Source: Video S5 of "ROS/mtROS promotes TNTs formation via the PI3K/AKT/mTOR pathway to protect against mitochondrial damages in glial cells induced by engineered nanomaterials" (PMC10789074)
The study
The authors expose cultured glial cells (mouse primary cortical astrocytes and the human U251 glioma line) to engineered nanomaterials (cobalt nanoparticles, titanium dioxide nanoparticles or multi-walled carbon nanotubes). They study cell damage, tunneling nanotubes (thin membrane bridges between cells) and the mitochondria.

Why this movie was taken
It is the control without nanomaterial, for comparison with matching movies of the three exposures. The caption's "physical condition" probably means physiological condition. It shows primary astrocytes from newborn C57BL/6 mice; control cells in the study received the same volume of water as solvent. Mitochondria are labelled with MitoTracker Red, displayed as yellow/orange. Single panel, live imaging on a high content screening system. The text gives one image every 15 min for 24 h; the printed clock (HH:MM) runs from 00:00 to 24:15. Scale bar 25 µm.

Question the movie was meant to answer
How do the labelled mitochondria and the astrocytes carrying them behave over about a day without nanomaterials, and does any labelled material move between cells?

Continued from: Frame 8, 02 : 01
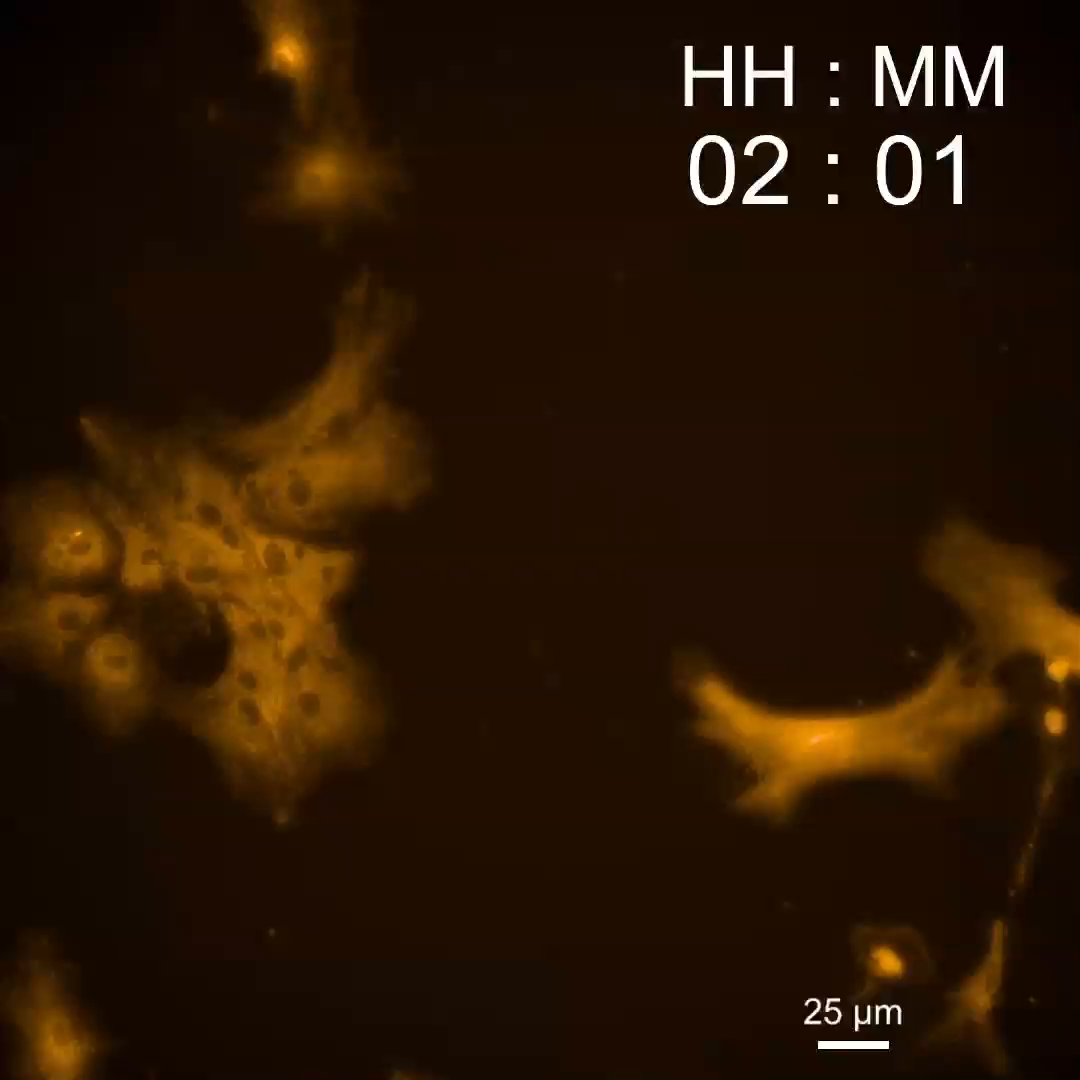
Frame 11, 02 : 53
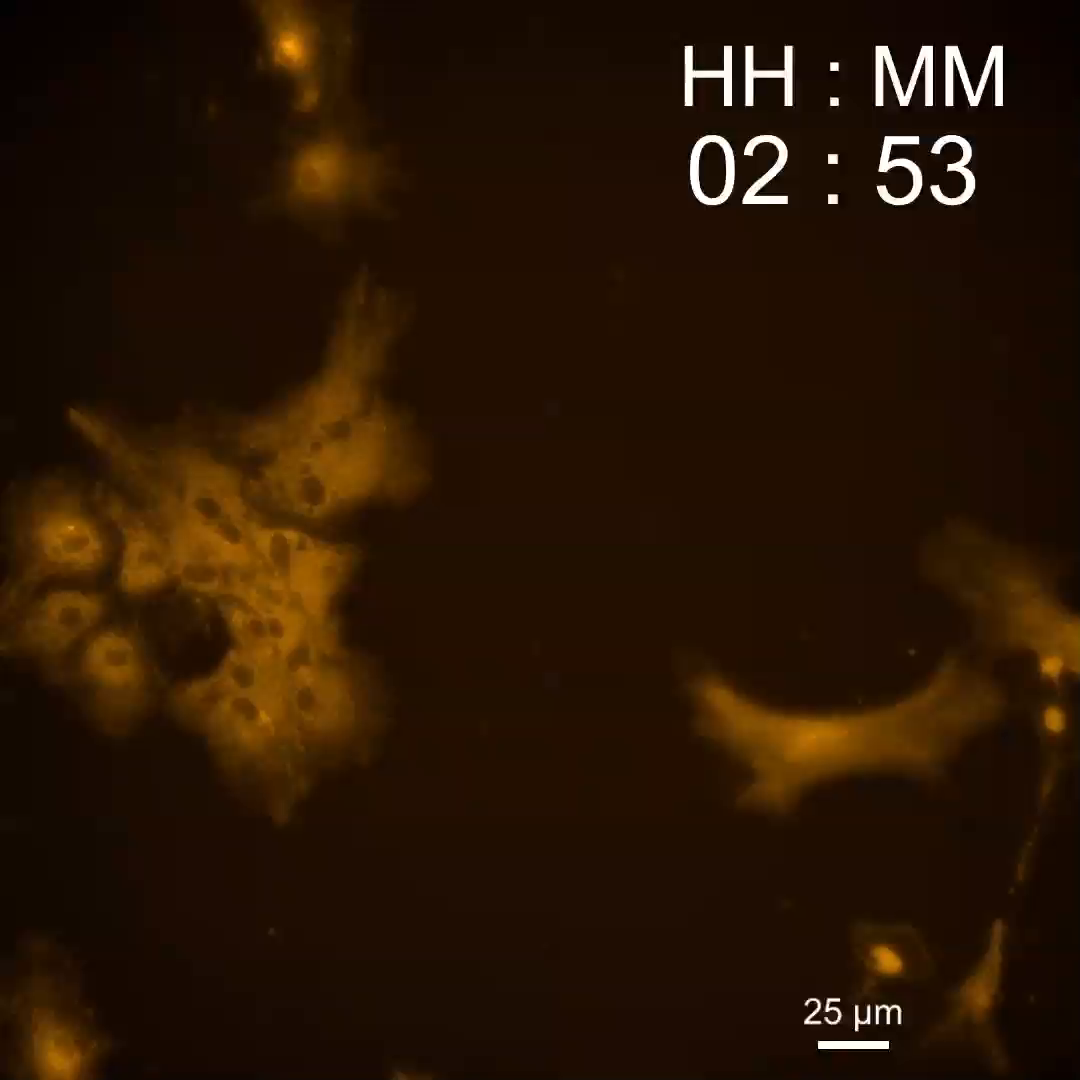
The island astrocytes are now moving, slowly, relative to one another. The field is nearly steady over these 52 minutes, so local motion can be trusted. The pointed process at the island's upper edge advances about 6 µm, consistent with slow actin-driven protrusion, while the nucleus in the upper lobe shifts by about 5 µm. The clefts beneath that lobe and around the rounder cells on the island's outer side are clearer, probably from weakening contacts under tension. The central gap stays open.

The polarised cell keeps its shape and adhesions but loses about a third of its MitoTracker signal, and its thin bright perinuclear streak fades. The small upper cell and the lower-left cell lose roughly half that proportion, and the island only a few per cent. Loss this uneven does not fit bleaching alone; dye leaving the polarised cell, possibly as its mitochondria depolarise, would fit, but the movie cannot separate these. Its links to the neighbour are now hard to see, which could be dimming rather than rupture.

In the upper pair, a small labelled spot becomes distinct on the side of the larger cell facing its partner. It may be mitochondria or vesicles moving, but it does not visibly cross. The beaded process keeps its break.

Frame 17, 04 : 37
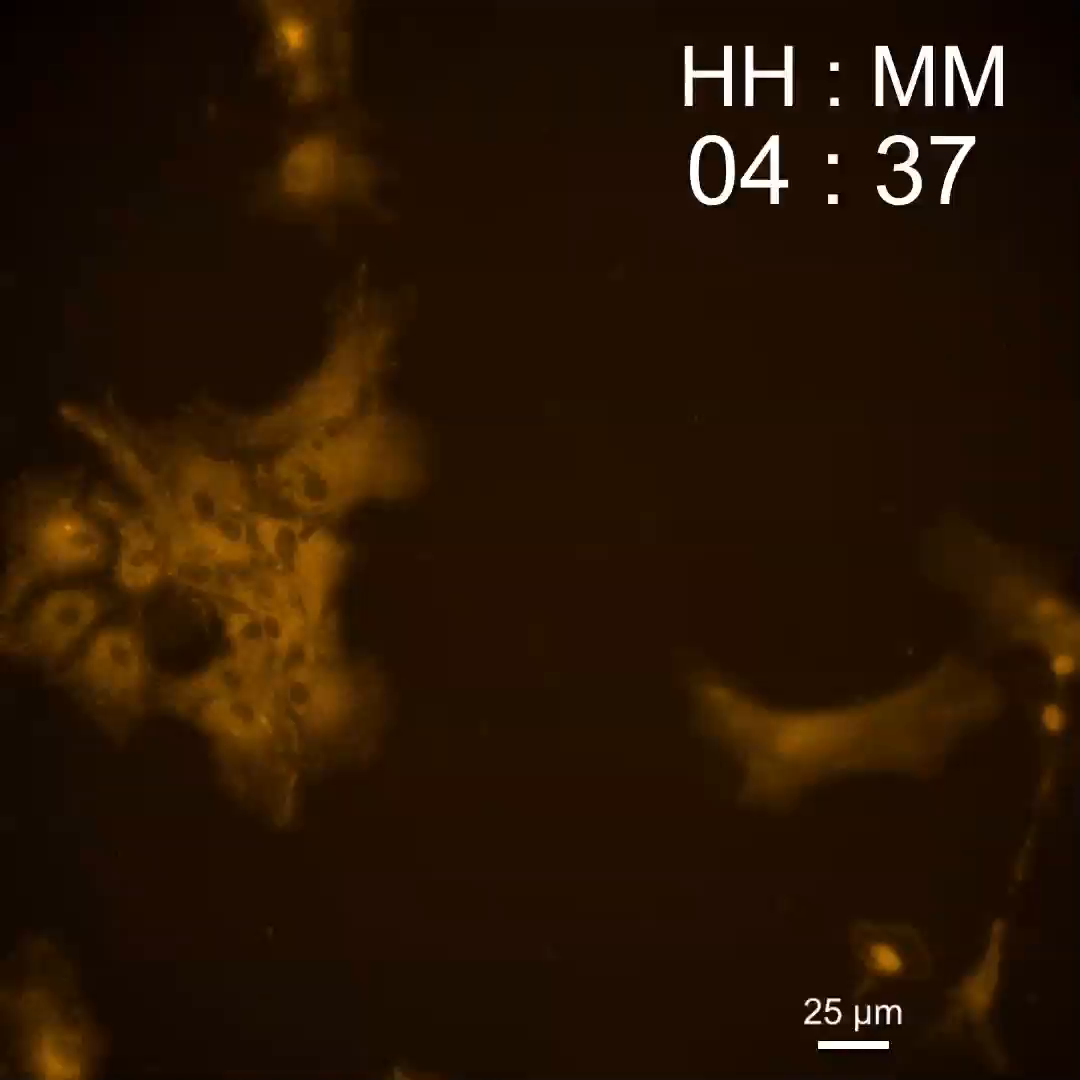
The island astrocytes re-establish close apposition, gradually over these 104 minutes. The cleft beneath the upper lobe narrows to short remnants, and thin lamellae partly fill the dark borders around the rounder outer cells, probably through actin-driven spreading and renewed adhesion. This corrects my reading of progressive contact weakening: those clefts were at least partly reversible. The central gap stays open, shrinking by 2–3 µm at most, so its neighbours still do not crawl across it. The island's concave free edge draws in by about 4 µm, consistent with contraction. Fine strands sharpen inside the island, but could be mitochondria or folded cell margins.

The polarised cell keeps its adhesions while its MitoTracker signal falls by roughly another third; the loss then slows. The island loses less than a tenth over the same time, so unequal dye loss still explains the fading better than bleaching alone. In the upper pair, the faint material between the two cells thins, so their contact is weakening or becoming too dim to follow. Beside the polarised cell's neighbour, the upper bright body moves about 4 µm away from the polarised cell while the lower oval stays put, so the two are not rigidly joined. The beaded process keeps its break, and no label visibly enters another cell.

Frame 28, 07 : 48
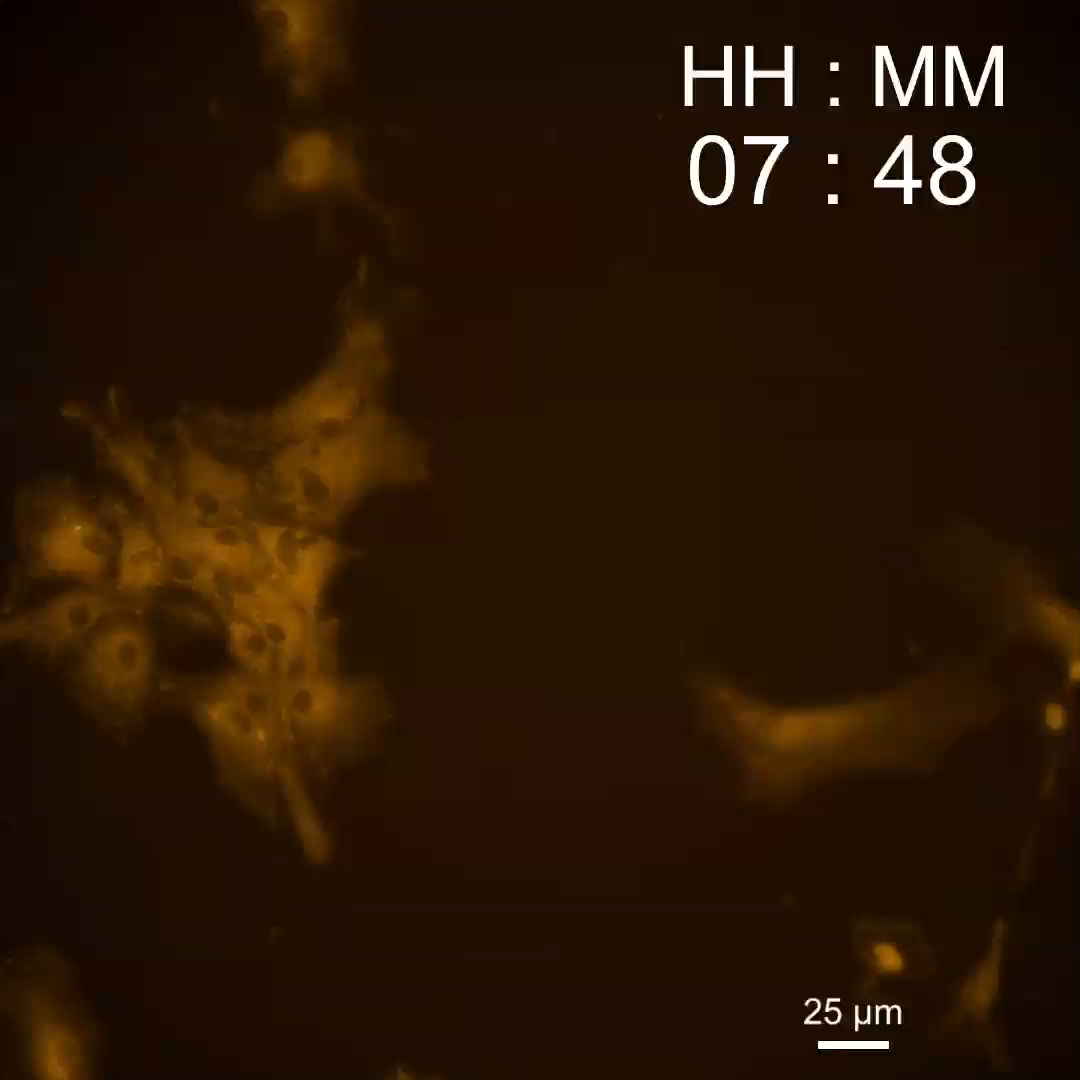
The island astrocytes have begun extending discrete processes, probably through actin-driven protrusion with microtubules filling the growing arms. At the lower tip, a blunt, labelled process becomes distinct by about 06:38 and lengthens mainly near the end, putting the tip about 17 µm further out. The cell on the island's outer side changes from rounded to elongated, with an arm reaching away from the island.

The central gap loses its round rim: dim material occupies part of its upper side, while the cells below draw apart. This fits uneven spreading and retraction, so the earlier force balance no longer holds.

The upper pair separates, or nearly so. The larger cell's margin draws back and the material between the two fades almost to background by 06:04–06:38, with no label seen to cross; the smaller cell sends fine processes toward the island but makes no visible contact. The polarised cell keeps its shape, and its MitoTracker signal has almost levelled off. Beside its neighbour, the upper bright body moves another 5 µm or so away while the lower oval stays put, and the beaded process persists.

Labelled bodies about 10 µm wide appear at 06:56, 07:13 and 07:30, each gone by the next image. They are probably loose cells or fragments drifting in the medium, a route by which label can reach a cell without any bridge.

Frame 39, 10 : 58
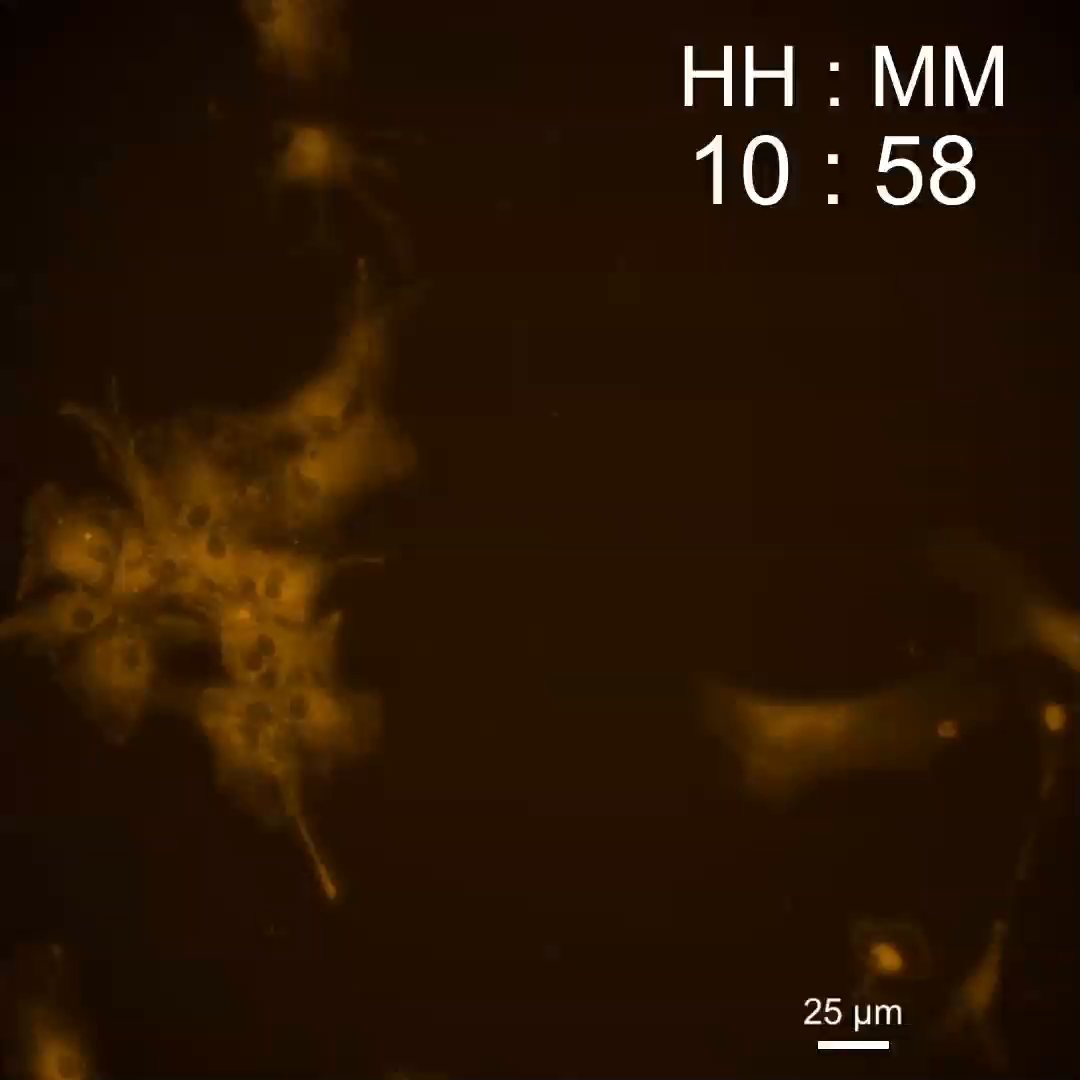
The astrocytes are withdrawing broad lamellae and keeping narrow arms, and the first labelled object reaches another cell, probably through the medium. A bright body of about 6–7 µm appears alone above the neighbour's pale lamella at 08:57. By 09:14 it is gone, and a similar body lies on or beside the polarised cell's arm. If they are the same, it moved about 75 µm within 17 minutes with no visible bridge, which suggests a drifting fragment that settled. It then keeps hold of the arm and creeps about 8 µm toward the cell's centre. Its origin and any uptake are unknown, so this is not evidence of nanotube transfer.

The island's lower arm thins from roughly 9 to 4 µm as its tip advances about 20 µm by 10:41, then draws back about 6 µm. Microtubule-supported extension with loss of its lamellar flanks would fit. A fine spike also grows from the free edge, while the upper lobe's margin retreats. The upper small cell becomes compact with thin radiating processes.

Strands cross the upper side of the central gap, which shrinks: neighbours now help close it.

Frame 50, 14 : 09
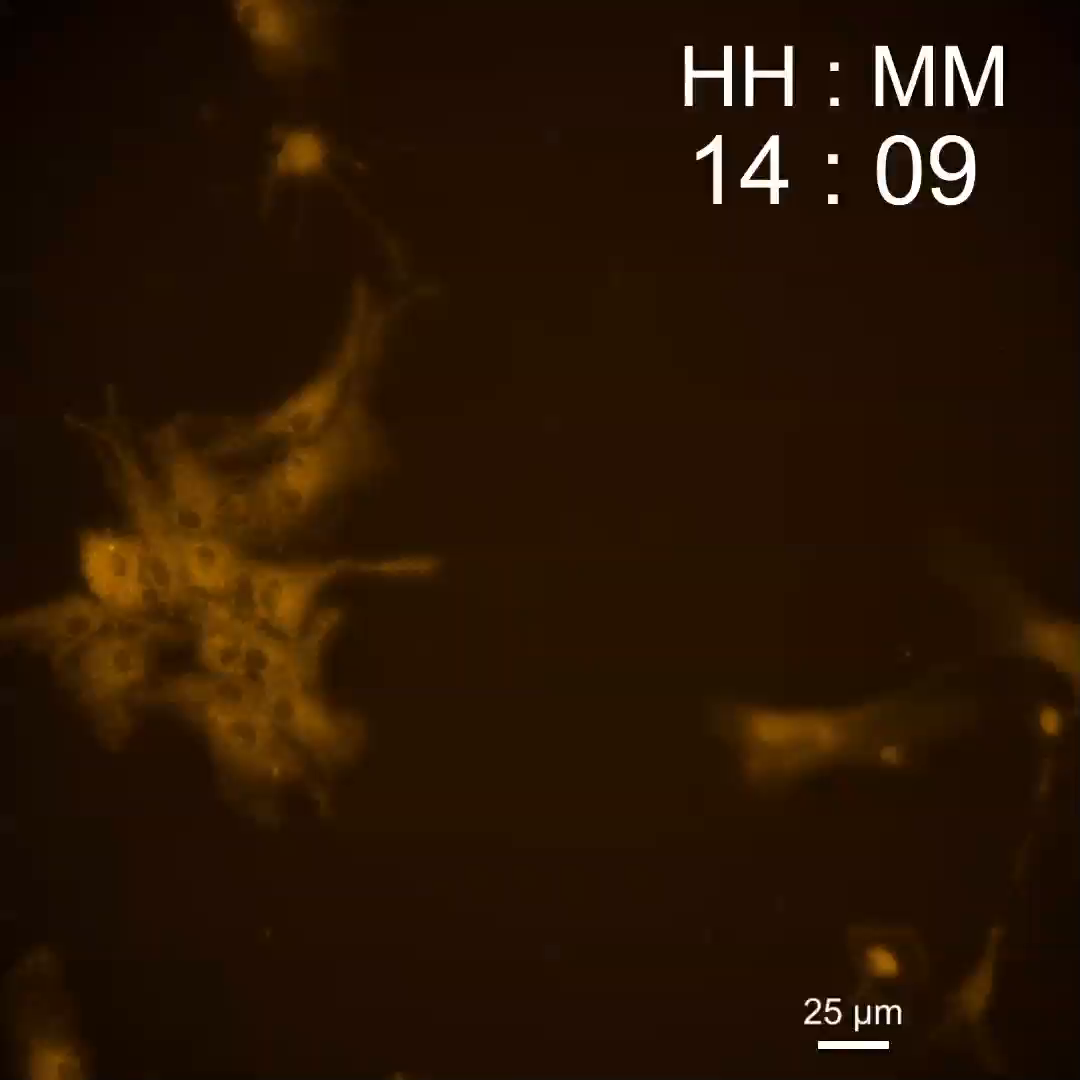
The island astrocytes are swapping one long arm for another as the cluster draws inward. The lower arm still holds its length at 12:08, then loses about 24 µm in a single 17-minute interval, and its stub is gone by 13:17. The spike on the free edge grows mostly from 12:25, by about 20 µm in all, and thickens. Release of tip adhesion followed by contraction would explain the fast withdrawal; any mechanical coupling between the arms is a guess. An outer cell pulls in its margin by about 20 µm, most sharply after 13:34, and its MitoTracker signal intensifies, probably because its contents are packed into a thicker body.

The bright body on the polarised cell travels steadily about 20 µm toward the cell's centre, roughly 0.1 µm/min, as that arm narrows. An attached fragment carried by rearward cortical flow or arm shortening fits, and uptake remains unproven. From about 12:59 a faint thin strand can be followed from the same cell to its neighbour, probably what remains of their old contact as the lamella withdraws.

Two more labelled bodies appear in single images at 12:25 and another at 13:51, again probably drifting. The upper small cell's long process now ends close to the island's upper spikes, but contact is unresolved and no label visibly crosses. The central gap stays open.

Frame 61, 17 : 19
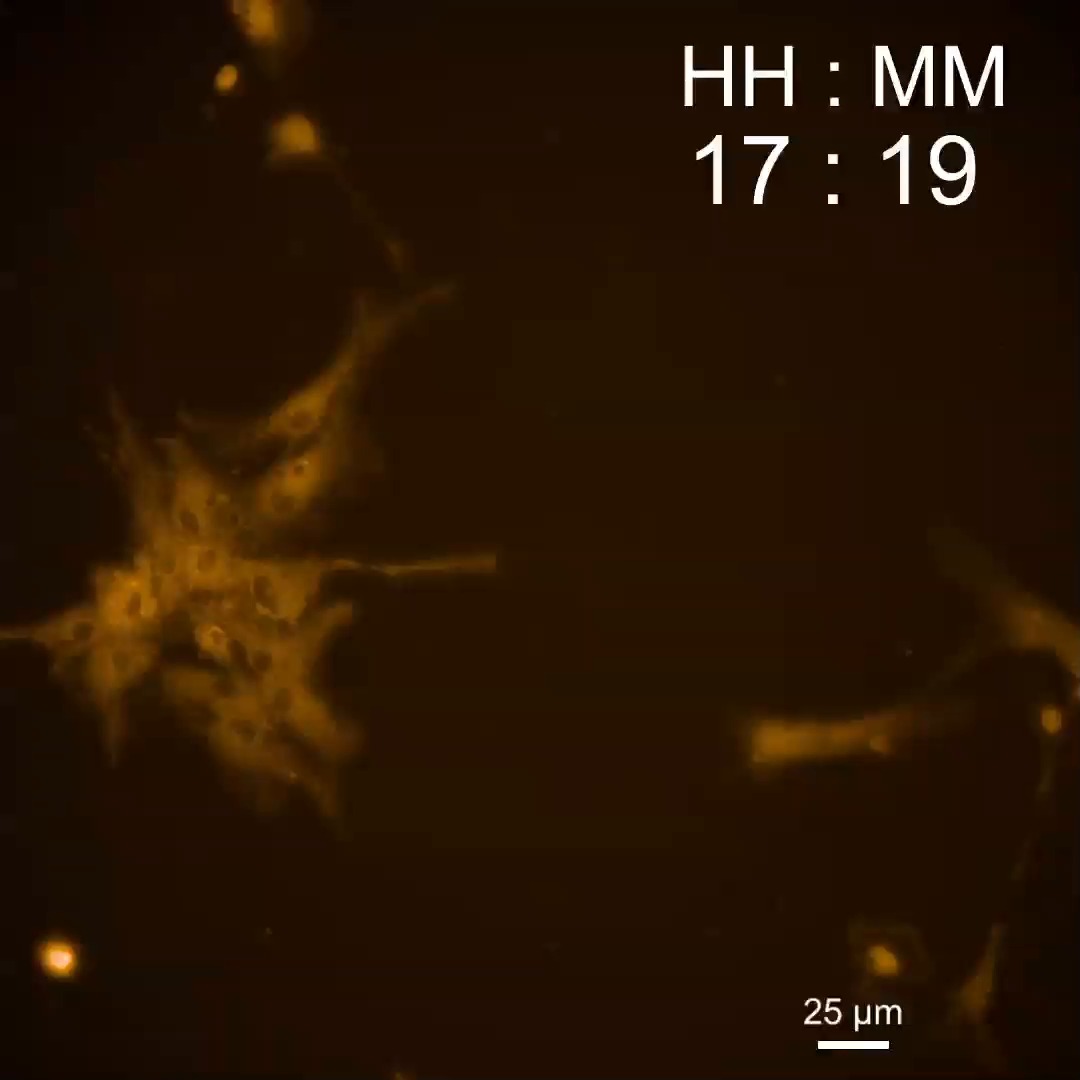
The lower-left astrocyte gives up its spread shape and rounds into a compact body about 14 µm wide. Its front tip stays in place until about 15:53 while the cell body moves into it, about 35 µm toward the island after 15:35. By 17:02 a round, very bright cell sits where the front had been. Release of rear adhesion with contraction toward the remaining front attachment would do this and pack its mitochondria into a thick ball. Mitotic rounding and early death both fit; neither division nor blebbing is seen.

Beside the central gap, a second cell contracts into a small bright ring around a dark centre, first hinted at 16:27 and clear by 17:02. The island's free-edge arm extends steadily by about 20 µm (0.1 µm/min) while its base thins, consistent with a tip advancing under tension. The strongly labelled outer cell draws inward and dims as it flattens against its neighbours, while the cell below it narrows to a pointed arm.

The polarised cell contracts to a narrow bar, and the strand to its neighbour becomes a distinct thin arm as the lamella around it withdraws. Its attached bright body slows, moving only about 5 µm, so uptake is still unproven. Another bright body, about 8 µm, appears near the upper pair at 17:02, probably drifting in. The upper small cell's process swells near its tip beside the island's spike, with no label visibly crossing.

